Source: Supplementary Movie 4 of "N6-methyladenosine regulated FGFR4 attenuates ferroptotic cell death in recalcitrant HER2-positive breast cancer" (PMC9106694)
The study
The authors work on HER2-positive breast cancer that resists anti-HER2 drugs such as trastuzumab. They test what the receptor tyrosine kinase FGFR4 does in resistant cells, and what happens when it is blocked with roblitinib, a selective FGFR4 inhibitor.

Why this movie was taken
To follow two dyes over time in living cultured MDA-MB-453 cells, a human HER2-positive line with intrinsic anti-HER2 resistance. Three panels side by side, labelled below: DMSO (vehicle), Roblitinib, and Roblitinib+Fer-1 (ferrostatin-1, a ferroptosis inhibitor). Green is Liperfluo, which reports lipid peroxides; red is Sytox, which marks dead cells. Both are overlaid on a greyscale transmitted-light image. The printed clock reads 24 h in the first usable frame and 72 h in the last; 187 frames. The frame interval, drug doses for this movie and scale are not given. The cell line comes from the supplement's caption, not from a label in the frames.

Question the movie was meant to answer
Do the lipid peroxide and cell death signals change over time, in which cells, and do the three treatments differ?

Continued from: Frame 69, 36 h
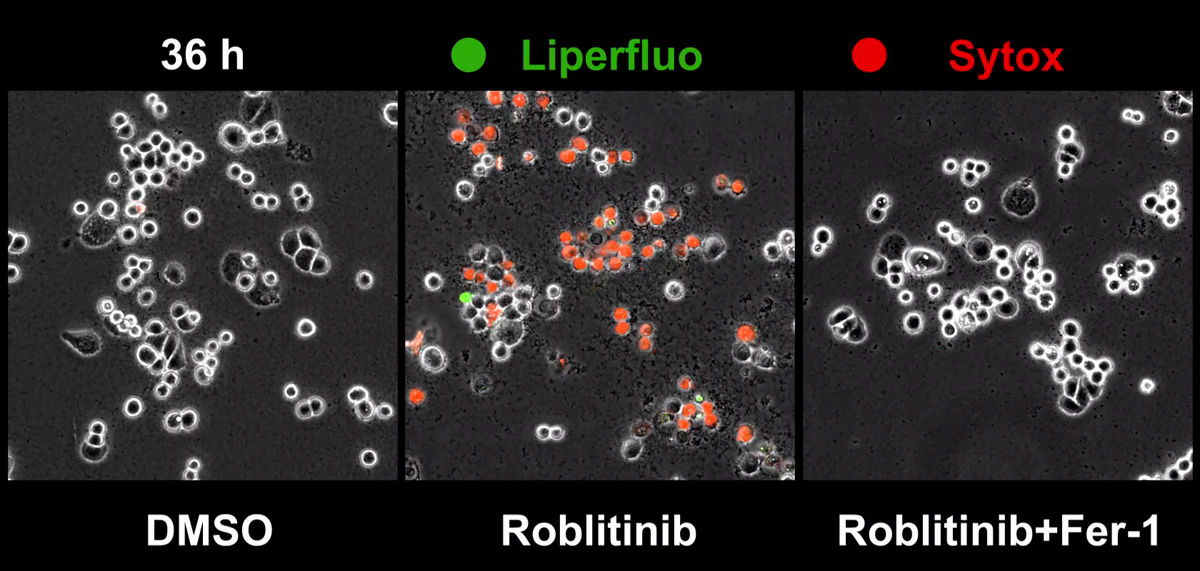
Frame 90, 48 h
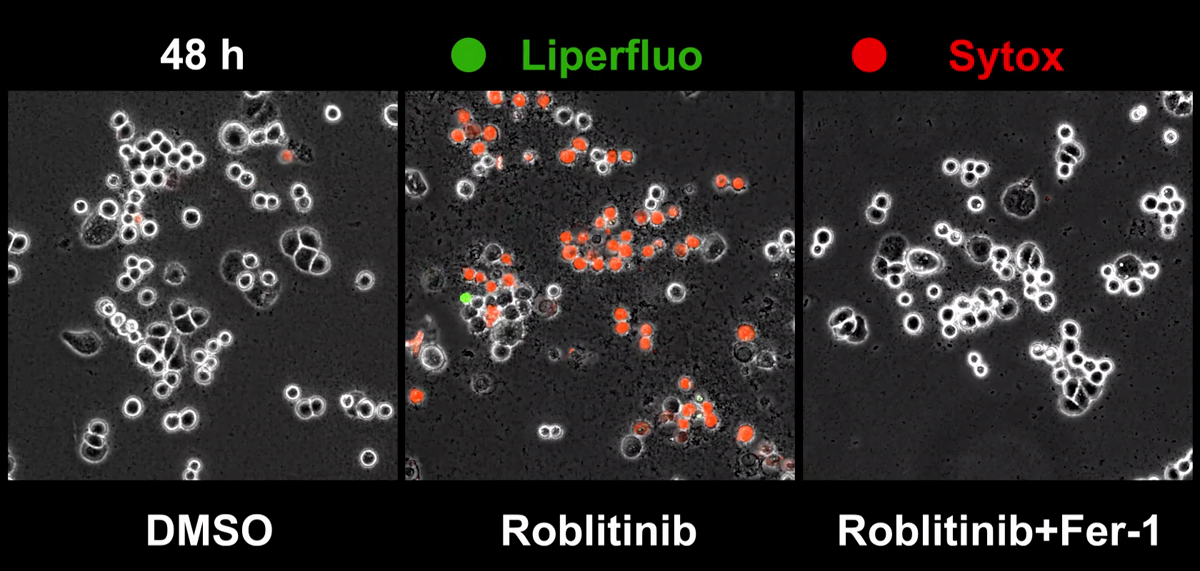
Roblitinib-treated cells have settled into a divided state: the sensitive cells are dead, and the rest mostly keep their membranes sealed. The last mixed cells finish leaking, with the upper-right pair and the left edge of the triangular cluster now showing Sytox more clearly. A cell beside the left cluster has dulled and gained faint Sytox without obvious Liperfluo, so late deaths trickle on, and peroxidation there may be too brief or weak to catch. Many of that cluster's lower cells still exclude Sytox.

With ferrostatin-1, some cells probably divide despite roblitinib. In the right-hand cluster, one cell becomes irregular, then two smaller touching cells occupy its place and persist; a central pair likewise becomes three. Neither site takes up Sytox, which argues against rupture, although attachment of a passing cell is possible. Trapping lipid radicals therefore appears to preserve working cells, not merely delay leakage.

Attached DMSO cells stay largely intact; a new Sytox-positive body beside existing debris may be a drifting corpse.

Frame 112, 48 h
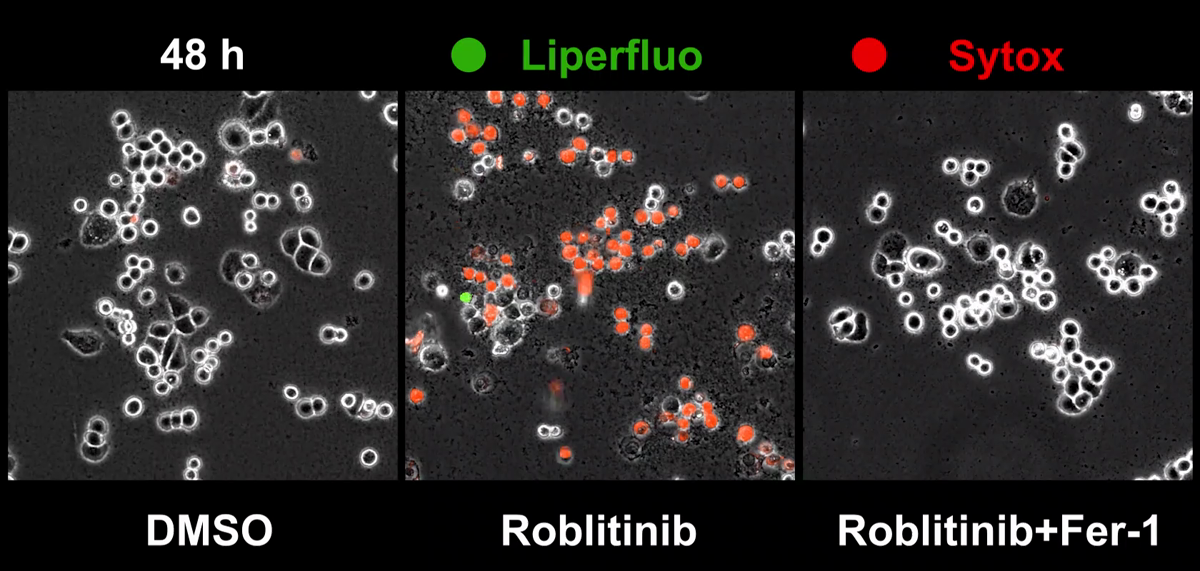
Roblitinib-treated cells remain mostly divided into corpses and survivors, with only slow additional death. Beside the Sytox-positive cell at the right, a dull neighbour gains Sytox in place over several time points, with no obvious Liperfluo before it. This resembles the earlier late death, so its peroxidation was either weak or missed, or it died another way. Most lower left-cluster cells still exclude Sytox, while the compact Liperfluo-bright body there still takes up no Sytox. The Sytox-positive streak below the central cluster and the new bodies lower down appear abruptly where no cells stood, so they are probably corpses in motion, not new deaths.

In DMSO, the dark, granular cell under the uppermost cluster slowly gains more Sytox in place, still without Liperfluo, so a Liperfluo-silent death is possible without the drug. One member of an upper pair also suddenly looks ragged and faintly Sytox-positive from one frame to the next, which favours passing debris landing on it. Nearby, the Sytox-positive body stays lodged against the debris where it had drifted in. A lower pair becomes a lasting trio, possibly by division. Ferrostatin-1 cells still exclude Sytox, extending their protection.

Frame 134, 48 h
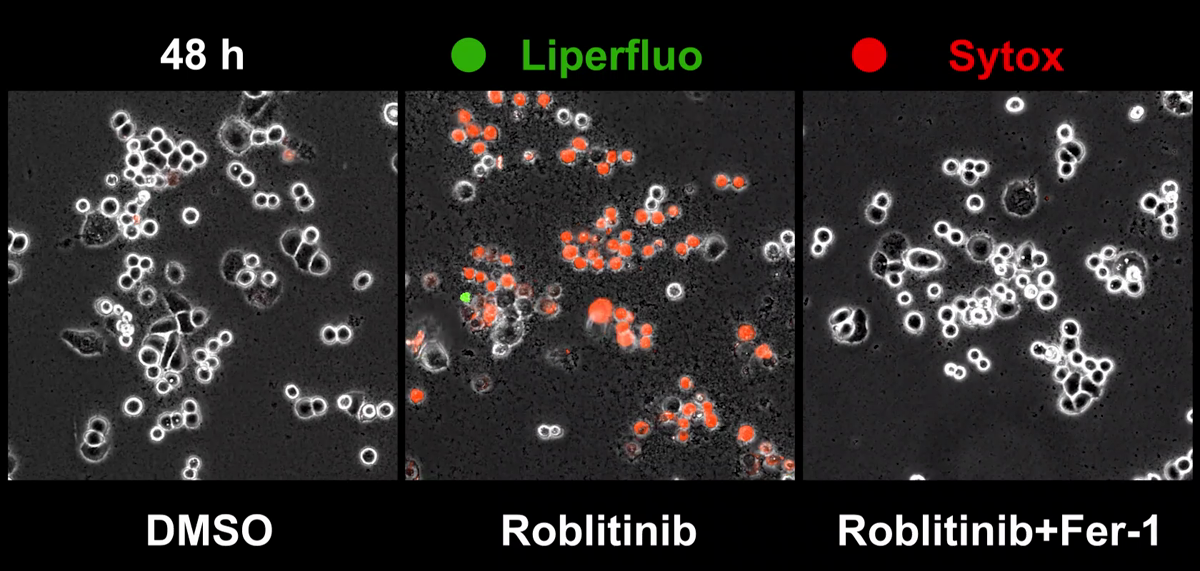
Roblitinib-treated survivors are still being lost one at a time, without the strong Liperfluo signal of the first wave. The clearest is a round cell on the lower side of the chain near the top: its bright halo fades until it looks grey and swollen, then Sytox enters from one edge and fills it within about an hour and a half. On the right side of the left cluster, another round cell keeps its halo for most of the interval, then dulls and takes up faint Sytox. A neighbour in that cluster and a dull cell below the bottom cluster also become weakly Sytox-positive. These late cells lose optical contrast before their membranes leak, but their peroxidation may be too weak or brief to catch, so ferroptosis cannot be assigned to each one. Most lower left-cluster cells remain sealed.

The large Sytox-positive bodies over the group of four arrive suddenly and blurred, so they are floating corpses, not new deaths; the earlier streak has likewise drifted away.

In DMSO, the ragged upper pair now looks round, sharp and Sytox-free, so passing debris explains it. The dead cell under the uppermost cluster keeps strengthening in Sytox. Ferrostatin-1-treated cells still exclude Sytox.

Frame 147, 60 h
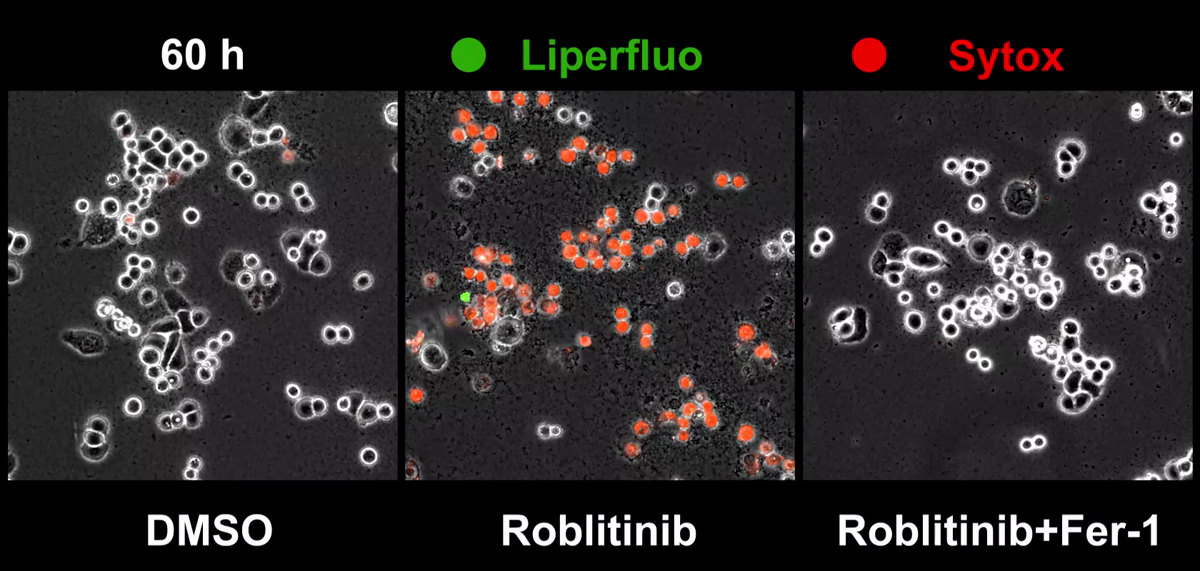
Roblitinib-treated survivors in the left cluster are now dying too, so its resistance was partly a delay. Cells along its right side, faintly stained before, strengthen in Sytox in place, and many lower cells follow; this weakens the earlier picture of a settled divide. A dull cell in the upper chain also begins to take up Sytox after losing its halo. No clear Liperfluo rise precedes these deaths. Lipid peroxidation may be brief, or the probe may be depleted by now, but another kind of death remains possible. The compact Liperfluo-bright body takes up no Sytox, so it is probably inert debris. Large spread cells below the cluster and a few round pairs still exclude Sytox.

The floating corpses leave the group of four, uncovering its original dead pairs, while a new Sytox-positive body appears abruptly in open space, probably another drifting corpse.

Most DMSO cells remain intact, and one probably divides: in the right-hand group, a rounded cell perched at the top gives way to two smaller touching cells that stay there. The single dead cell under the uppermost cluster persists. Ferrostatin-1 cells also remain intact; a pair that arrives suddenly has settled there, not divided.

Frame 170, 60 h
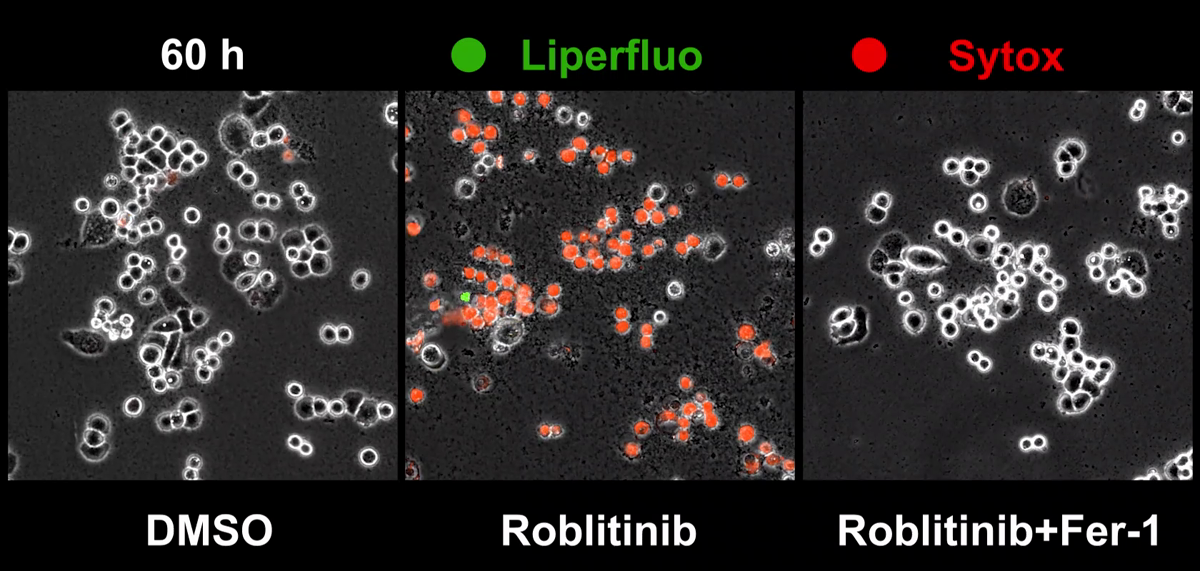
Roblitinib-treated survivors keep dying while DMSO cells appear to proliferate, so the treatments now differ in growth as well as survival. With roblitinib, an isolated round pair below the left cluster dies in sequence: one cell swells and loses its halo, its partner dulls about an hour later, and Sytox then enters them in the same order. Optical injury therefore again precedes clear leakage, and no Liperfluo rise is seen. The first cell dies without touching a corpse, so contact is not required, although a diffusing signal is possible: in other cultures ferroptosis crosses cell-free gaps (PMC11639682). The lower of two round cells on top of the triangular cluster, which does touch corpses, follows the same course while its upper partner keeps its halo. Large spread cells beside the left cluster still exclude Sytox, perhaps because they handle iron or oxidisable lipids differently. A Sytox-positive body below the central cluster disappears, so corpses continue to drift away.

In DMSO, the right-hand group becomes a rosette over several time points: a small round cell on its lower side is replaced by two, and more cells follow. Just to its left, a single round cell arrives, becomes a pair and begins to flatten. Both fit division, although attachment could contribute.

Ferrostatin-1-treated cells keep excluding Sytox despite FGFR4 inhibition, extending their protection.

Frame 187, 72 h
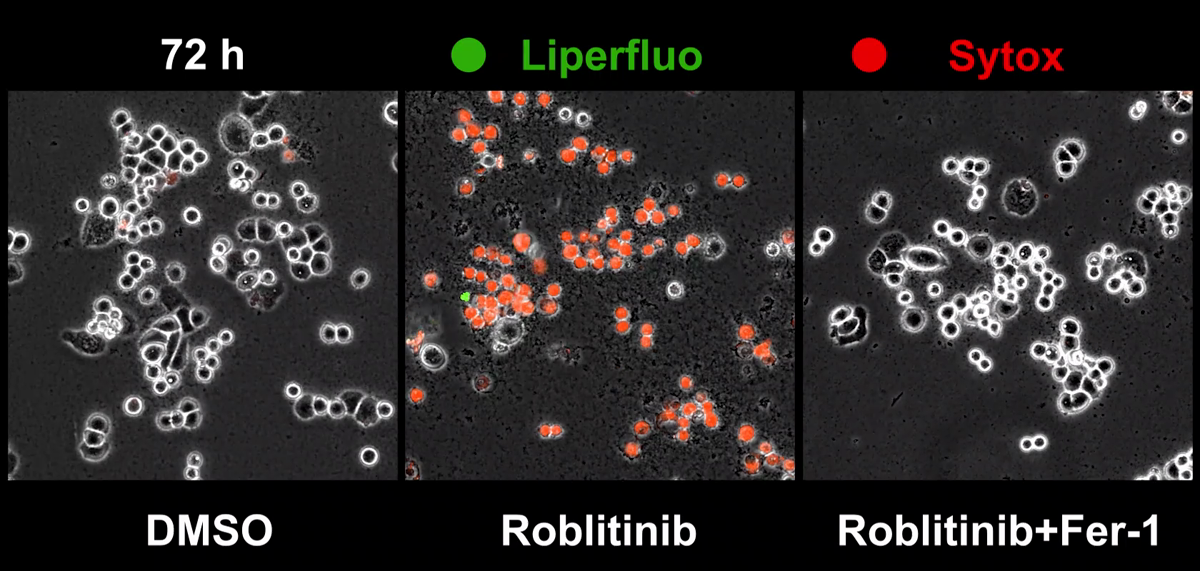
Roblitinib-treated cells reach 72 h nearly all dead, and survivors still fail singly. The isolated round cell between the upper chain and the left cluster keeps its halo for most of the interval, then dulls and fills with Sytox in place. It shows no Liperfluo rise and touches no corpse, so contact was not needed, though signals diffusing from nearby corpses cannot be excluded. The last round cell on top of the triangular cluster loses its halo and turns granular without Sytox so far, so injury again comes first. A dull cell at the right edge also gains Sytox. Ferrostatin-1-treated cells avoid such late losses, which suggests lipid radicals drive them even where the probe stays silent. About ten cells, mostly large spread or round ones, remain sealed, so some at least resist until 72 h. The blurred Sytox-positive bodies above the left cluster arrive abruptly and are floating corpses.

Most DMSO cells stay sealed and appear healthy: the cells beside the rosette flatten and broaden against it, consistent with spreading after division, and a small round cell joins its edge. The lower pair that vanishes simply drifted off. Ferrostatin-1-treated cells change little now, but their phase-bright area has risen by about a fifth since the start, much as in DMSO. Protection thus seems compatible with growth, although drifting cells contribute to both figures.

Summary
MDA-MB-453 cells stay alive only while they reduce membrane lipid peroxides, and FGFR4 inhibition appears to undermine that defence. At the start (24 h), nearly all cells were sealed in every condition, and a fading Liperfluo haze obscured early differences. The clock advances in 12 h steps, and even spacing gives about 16 minutes per frame. From about 26 h, attached roblitinib-treated cells dulled or swelled, then gained Liperfluo, often in groups, peaking near 30 h. Many exchanged it for Sytox in place about 1.5 to 6.5 h later, as expected if peroxidation precedes rupture and corpses lose the oxidised dye. This first wave was largely over during the 36 h label. From 48 to 72 h, survivors leaked more slowly, including most of the left cluster around 60 h, without a clear Liperfluo rise. By 72 h most roblitinib-treated cells were dead. Cells given ferrostatin-1 as well stayed sealed, so the death probably needs lipid radicals. DMSO cells stayed largely sealed, with one attached cell dying slowly without Liperfluo, and several groups enlarged, probably through division. Phase-bright area rose by about a fifth with DMSO and with ferrostatin-1, although drifting cells sometimes settled too.

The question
The movie answers this clearly for cell death and partly for lipid peroxides. Sytox accumulates in attached roblitinib-treated cells, but stays rare with DMSO or roblitinib plus ferrostatin-1; the 48 and 72 h frames show this best. Liperfluo rises transiently in many roblitinib-treated cells before or alongside Sytox, best seen late in the 24 h label, and is almost gone from cells by 48 h. The first frame cannot establish a difference because signal follows the haze, and late deaths lack a visible peroxide rise. Ferrostatin-1's rescue supports ferroptosis, but each treatment is one field, and the movie does not show how FGFR4 controls lipid defence.

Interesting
Late-dying cells lose their phase-bright halo, then gain Sytox without visible Liperfluo. Their peroxidation may be brief, or the unoxidised probe spent; bleaching alone is unlikely, because a loose Liperfluo-bright body keeps its brightness, though it shrinks, to 72 h. A DMSO cell also dies this way, so some late deaths may not be ferroptotic. I am fairly sure of the sequence, unsure of the cause. Adding fresh C11-BODIPY at 48 h, and adding ferrostatin-1 only then, would test whether late death still needs lipid radicals.

A few large, spread cells and some round cells remain sealed at 72 h, even beside corpses. They may have less labile iron, fewer oxidisable lipids or stronger GPX4 or FSP1 defence, or may simply be slower. Survival to 72 h is clear; lasting resistance is not. Retreating recovered survivors, and staining them for these factors, would separate the options.

Fine granular material collects around roblitinib-treated cells: it begins as the first cells die and roughly quadruples, while the other two fields stay flat. Its absence with ferrostatin-1 argues against simple drug precipitation. It may be membrane fragments or vesicles from ruptured cells; I am moderately confident. Membrane dye, electron microscopy and a cell-free drug control would test this.

